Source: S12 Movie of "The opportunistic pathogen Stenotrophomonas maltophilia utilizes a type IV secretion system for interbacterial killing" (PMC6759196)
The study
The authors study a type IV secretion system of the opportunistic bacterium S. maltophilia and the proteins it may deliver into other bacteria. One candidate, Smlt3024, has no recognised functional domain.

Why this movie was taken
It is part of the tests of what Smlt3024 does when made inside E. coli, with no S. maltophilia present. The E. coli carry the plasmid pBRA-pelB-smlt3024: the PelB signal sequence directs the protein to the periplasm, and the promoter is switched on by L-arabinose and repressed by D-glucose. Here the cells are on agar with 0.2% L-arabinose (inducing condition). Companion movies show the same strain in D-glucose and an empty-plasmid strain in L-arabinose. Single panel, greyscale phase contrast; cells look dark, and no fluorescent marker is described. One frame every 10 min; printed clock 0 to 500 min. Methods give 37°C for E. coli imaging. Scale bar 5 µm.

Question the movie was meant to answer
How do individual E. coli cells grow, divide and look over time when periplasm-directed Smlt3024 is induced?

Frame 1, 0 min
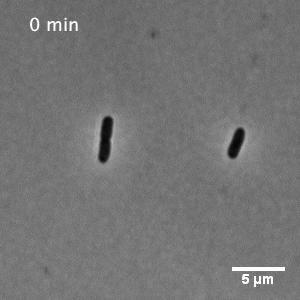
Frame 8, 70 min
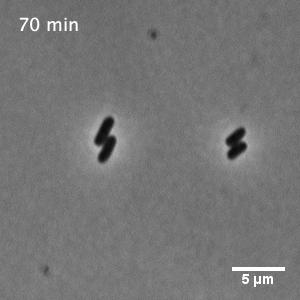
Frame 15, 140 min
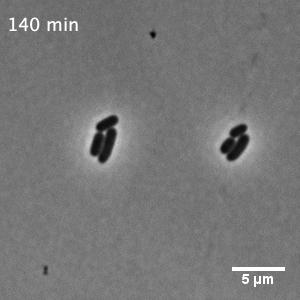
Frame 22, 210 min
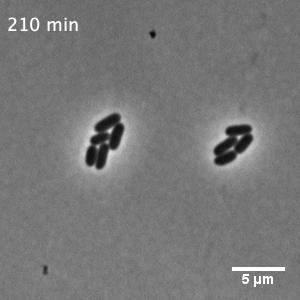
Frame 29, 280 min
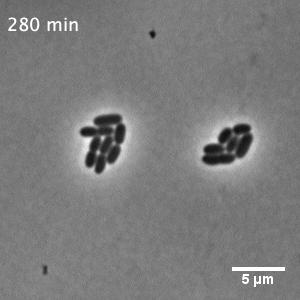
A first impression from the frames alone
Slow but persistent proliferation of intact rods: the cells look restrained in growth rather than lysed or blocked in division. Seen: two founders become about 39 cells in 500 min and summed length rises about 10-fold, a mean doubling time near 2.5 h. Rounds of septation complete throughout, with no visible lysis, swelling, rounding or filamentation. From the notes: empty-plasmid cells on arabinose and this strain on glucose double in about 45 min. Established: periplasmic toxins that cut the wall or membranes often cause rounding, swelling or lysis, and a divisome block causes filaments. Inference: Smlt3024 in the periplasm probably limits biomass production, for example through energy supply, nutrient uptake or envelope precursor supply. A cost of Sec export is not excluded.

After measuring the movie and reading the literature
Toxin slows bacteria without bursting or jamming them
In one movie, two E. coli making the toxin Smlt3024 in the space between their membranes became 39 intact, short, dividing rods in 500 minutes, roughly three to five times slower than controls, as the source paper already reports.

What is missing comes first: no test in the paper or in these movies says what Smlt3024 acts on. Membrane potential, ATP, permeability, uptake, and an exported inactive variant were not tested, and pixels cannot supply them. Only one movie, with two founders, shows the induced strain.

Within that limit the first reader saw correctly. Two founders, one about to divide, become 16 cells by 300 min and 39 by 500 min (eye counts). None of the 39 final cells is lysed, swollen, round or filamentous, nor was any such cell seen in 43 of 51 frames; loss of up to about 8% of cells is still possible. Summed length rises about ninefold, doubling in about 160 min, or 180 by area; the same method gives 39-61 min in two of two control movies over their first 100 min. Both induced colonies agree, though window-by-window rates are noisy.

Restrained growth rather than lysis or division block is thus supported for these cells. The reader's doubt, that exporting any protein would do this, is largely answered by the paper. Cytoplasmic Smlt3024 is harmless and a periplasmic immunity protein rescues plating (Fig 4E). Smlt3024 injected by X. citri, without PelB, lengthens doubling to 173 min against 77-92, and immunity restores 78 (Fig 5C). S13 and S14 agree by eye. Some findings limit the claim: plating of the induced strain almost vanishes, some contacted cells never divide, and toxin level was not measured in the rescue.

The proposed cause, a limit on energy, uptake or precursors, is inference. Cells here average about 2.1 um at 300 min, as in the paper; E. coli shrinks under nutrient limitation but enlarges under a useless-protein burden. This hints at a nutrient-like limit. It is weak: my segmentation could not confirm that controls are longer, and E. coli size is reported to change little at slow growth (abstract). Mild depolarisation, as with S. aureus TspA, stays open.

Nothing essential is new. The paper says, citing this movie, that cells slow quickly, are smaller, stay viable and divide for up to 8 h, shows it in Fig 4G, calls it stasis, and speculates about a periplasmic metabolic or signalling target. I add a doubling time for this movie and a tentative size argument. A 2024 study still lists the protein as hypothetical. Verdict: real, already the paper's own result, mechanism open.

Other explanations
1. Export or protein-production cost as main cause (about 5%). For: export overload can be toxic (abstracts); no exported inert protein or inactive variant was tested. Against: immunity rescue, slowing by T4SS delivery without PelB, harmless cytoplasmic form; useless LacZ enlarges cells, whereas these are short. Caveat: Smlt3024 level was not measured in the rescue, and LacZ is cytoplasmic.
2. Arabinose, plasmid or field effect (under 3%). Against: S10 and S11 grow fast.
3. Partial membrane depolarisation (about 25%, a subtype of the best explanation). For: S. aureus TspA acts from the E. coli periplasm, depolarises and is bacteriostatic. Against: with TspA growth ceased, while here it continues. Untested here.
4. Loss of expression or suppressors (under 5%). Against: no fast sector in either colony. Expression was not measured.
5. Mild wall damage or rare lysis (about 10%). For: near-loss of plating in Fig 4E. Against: 0 of 39 final cells; up to about 8% not excluded.

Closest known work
Nearest: PMC6759196 (source, opened): same movie and same result (slow, short, viable, dividing), same class of hypothesis. Left as new: only a doubling time for this movie and the size argument.
PMC11253643 (opened at passages): Smlt3024 (RS14405) binds VirD4, annotated hypothetical; no mechanism.
PMC8262851 (opened at passages): cites the source; no match for '3024' or 'stasis' beyond references.
PMC7456083 (opened at passages): TspA, bacteriostatic depolarising toxin acting from the E. coli periplasm; differs in stopping growth and in having a known action.
PMC4631207 (opened at passages): E. coli shrinks under nutrient limitation, enlarges with useless LacZ; no toxin.
PMC10933484 (opened by word search): no mention of Smlt3024.
PMC6222050 (abstract only): E. coli size changes little at doubling times over 90 min, which weakens size as a readout here.
PMC6899460 (abstract only): VgrG2b periplasmic toxin that disrupts morphology, a contrasting outcome.

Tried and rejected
Toxin-caused thinning: rejected, same narrowing in the control. Late recovery: no consistent trend, but windowed rates are noisy. Hidden lysis: none in 43 of 51 frames. Own measurement of control cell length: failed through over-splitting; ridge segmentation failed by merging. Search for a later mechanism of Smlt3024: none found.

